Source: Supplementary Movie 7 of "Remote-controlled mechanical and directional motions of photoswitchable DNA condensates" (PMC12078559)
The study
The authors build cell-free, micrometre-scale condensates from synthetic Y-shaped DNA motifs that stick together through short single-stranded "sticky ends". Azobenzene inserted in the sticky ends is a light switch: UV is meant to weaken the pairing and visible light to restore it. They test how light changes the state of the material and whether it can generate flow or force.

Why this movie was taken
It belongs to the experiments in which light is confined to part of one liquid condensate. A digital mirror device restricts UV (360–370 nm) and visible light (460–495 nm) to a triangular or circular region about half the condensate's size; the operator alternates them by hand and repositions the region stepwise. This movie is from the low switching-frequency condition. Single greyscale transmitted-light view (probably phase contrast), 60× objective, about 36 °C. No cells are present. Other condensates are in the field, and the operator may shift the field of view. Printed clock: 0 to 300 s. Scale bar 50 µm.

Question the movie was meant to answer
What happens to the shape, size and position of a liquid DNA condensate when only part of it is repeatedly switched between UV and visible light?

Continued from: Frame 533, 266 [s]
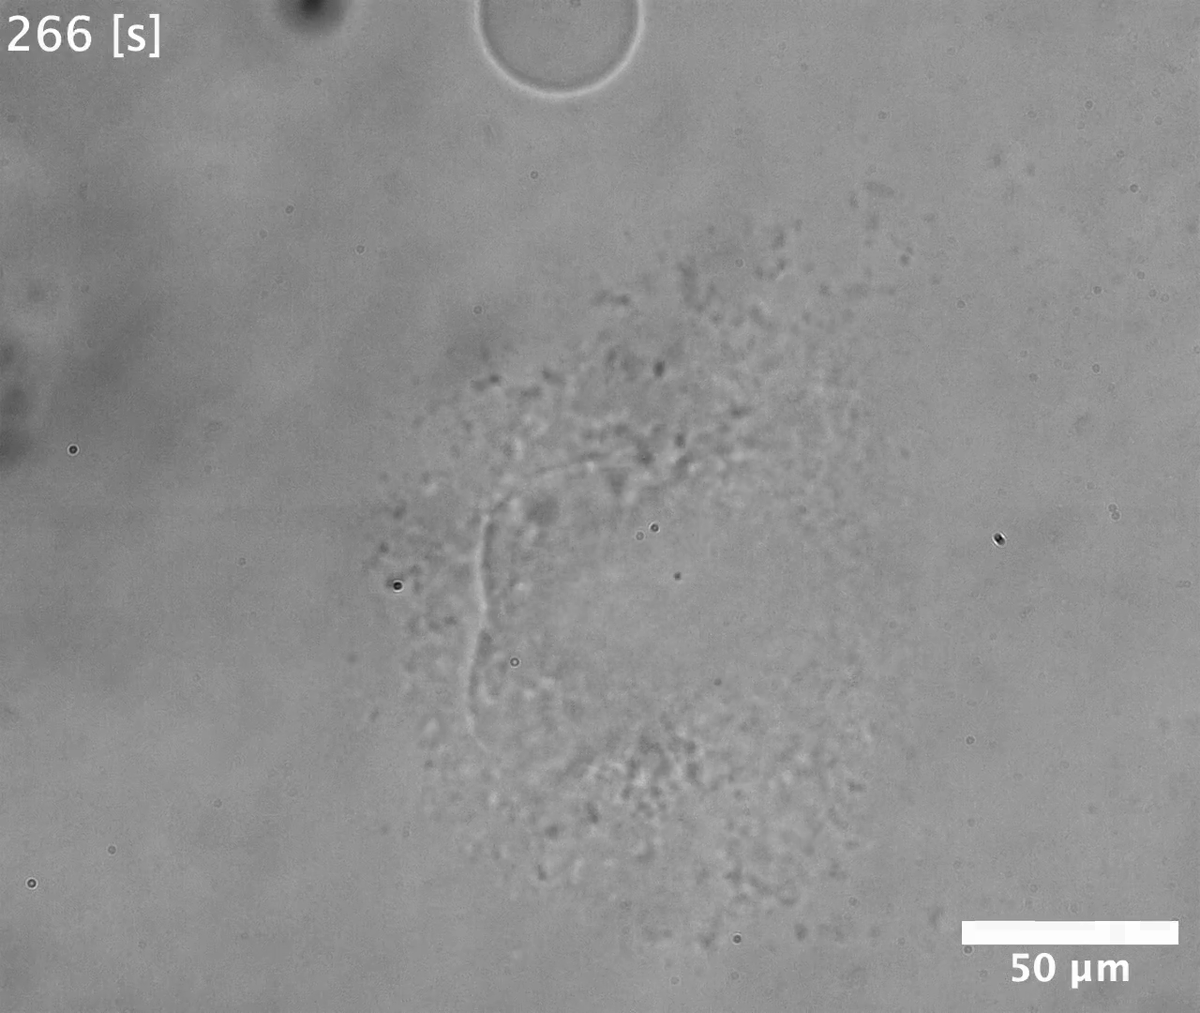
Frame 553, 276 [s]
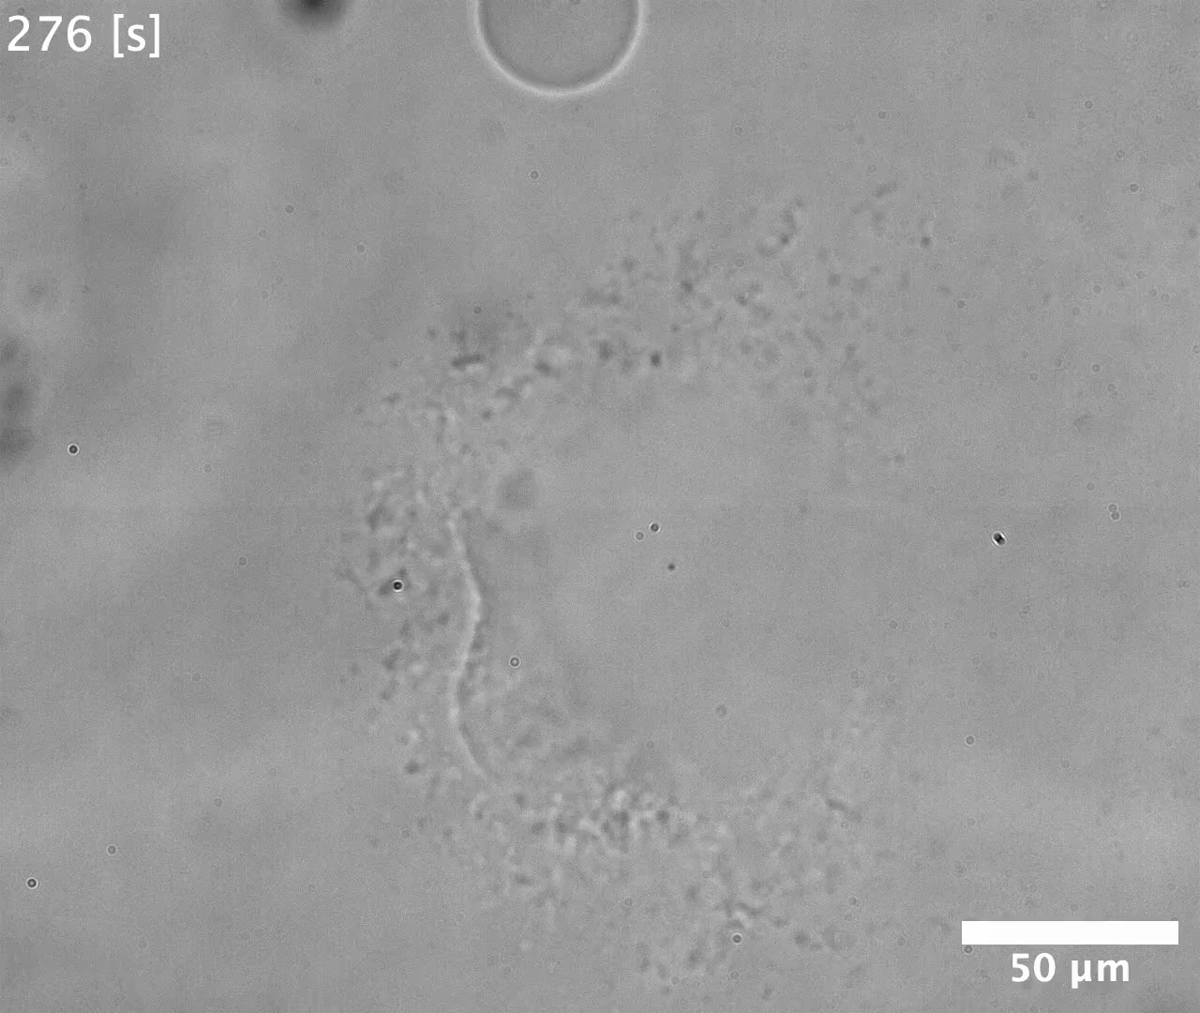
The sixth dissolution, probably driven by UV, gets a second dose and now bends the DNA remainder, though it barely moves it as a whole. A flash at 268 s, centred about 45–50 µm from the sliver, is followed by 270 s by a cleared zone that has grown from about 50 to 90 µm tall, then hardly widens. The faint boundary linking the sliver's upper end to the mesh disappears, so that partial closure was easily undone.

Domains above and below travel roughly 6–10 µm outward, fastest before 270 s, and a blurred body inside the upper end moves similarly. This still favours expansion from the lit centre, with Marangoni flow possible.

The sliver's upper end shifts about 7–8 µm away from the light and its lower end about 3 µm, but its middle only 1–2 µm, leaving it bowed toward the light. Simple radial pushing should not spare the nearest part, so the middle is probably pinned or stiffer, while the spreading mesh drags the ends. No re-condensation is visible yet, and the neighbouring condensate stays put.

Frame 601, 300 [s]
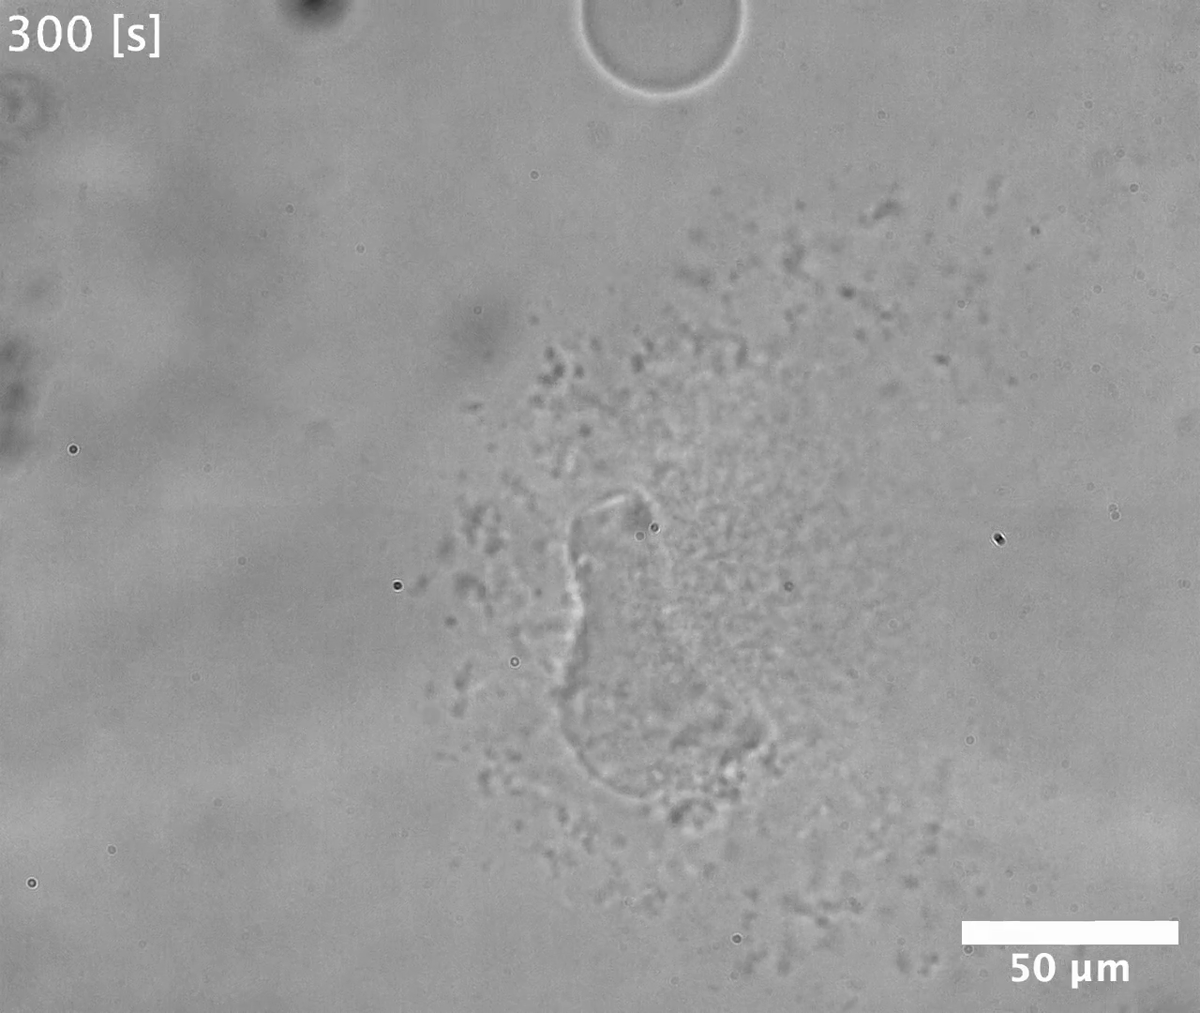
Returning cohesion ends the sixth cycle by rebuilding a closed, though misshapen, DNA body out of the open sliver. Until 290 s the lit centre stays clear, but a smooth, slightly darker crescent persists between it and the sliver, probably DNA that was only partly unpaired. A flash fills the field at 291–293 s, probably visible light, and by 294 s fine grains fill the cleared zone and a rim extends from both ends of the sliver, enclosing much of this crescent. The body is about 70 µm tall, tapering from roughly 45 µm wide at its lower end to 20 µm at the upper.

Measured against the neighbouring condensate, because the view shifts about 24 µm, the sliver's middle at 300 s lies within 1–2 µm of its place at 276 s while its upper end swings back about 4 µm. The dense reserve therefore re-forms an interface quickly, while the more dilute outer DNA only makes grains, which have not fused with it by 300 s.

Over the whole sequence the far edge has advanced roughly 84 µm, by ratchet-like push and partial recoil, but at the cost of much of the droplet. Swelling and Marangoni flow remain unseparated.

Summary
The droplet is a network of Y-shaped DNA motifs joined by reversible sticky-end bonds, and it behaves as a liquid. Two kinds of flash recur. Dim, local patches lasting 1–3 s, probably UV, are followed by loss of the lit boundary, dispersal and a push of the remainder away. Field-saturating flashes, probably visible light, are followed within about 3 s by fresh grains and usually contraction. Greyscale frames cannot confirm the wavelength, but the pairing holds throughout.

At 0 s the droplet is a circle about 80 µm across. One side opens from about 5 s, with a second dose at 32 s; grains appear at 45 s and coarsen to 82 s. Later dissolutions begin near 83, 137, 167, 230 and 262 s, the last four with a repeat dose. The second and third push hardest, briefly reaching about 3–5 µm/s; the fourth is weaker, and the last two barely move the remainder. Re-condensation with recoil follows, clearest at 123, 157, 202 and 250 s. By 222 s only a thin sliver survives among grains; by 300 s it belongs to a closed, misshapen body. A neighbour about 38 µm wide stays intact while in view.

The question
Partial switching displaces the droplet in a push-and-recoil ratchet, but opens, erodes and fragments it. Against other condensates, the far edge has moved about 20 µm by 65 s, 67 µm by 140 s and 86 µm by 222 s, with no net gain by 300 s (about 84 µm). Shape goes from circle to open crescent, sliver and irregular body. The final outlined body covers roughly 40% of the original projected area, surrounded by dispersed grains.

The movie answers clearly for shape and position, and only partly for size, because thickness and total DNA are unseen. It does not isolate switching frequency or separate swelling from Marangoni flow. Frames at 0, 65, 140, 222 and 300 s show this best.

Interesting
First, the push outlasts the light. After the dose at 83–84 s, about 36 of 44 µm of advance comes with no flash visible, and the slide stops and reverses only after the visible flash at 121 s. Unmodified cis azobenzene lives for days in the dark in benzene (PMC9951306), so unpaired motifs probably keep swelling or sustain a tension imbalance. The timing is clear, the cause untested. Vary the dark interval after one fixed UV dose while tracking labelled DNA.

Second, light erases grains and restores fine ones within about 3 s each way, but grains coarsen over tens of seconds without rejoining one droplet. Slow motif transport and fusion may limit recovery; longer visible phases and photobleaching recovery would test this. Flow diverges during dissolution and converges during re-bonding, and the condensate across the dispersed DNA drifts about 6 µm away by 105 s, which fits swelling. Yet a particle at 140 s moved against simple radial swelling, so Marangoni flow may also act. Track embedded beads in three dimensions while varying droplet thickness and lit area.

Third, the "dark body" I suggested pinned the rim is probably the small condensate, about 8 µm wide, seen ahead of the droplet at 0 s: it keeps its place within 1–2 µm through 222 s. The rim overran it, and it still looks distinct at 300 s, shifted about 10 µm as the body closed. It may lie at another height or resist fusion. Identity is moderately certain, non-fusion uncertain. Two-colour labelling with confocal stacks would test this.

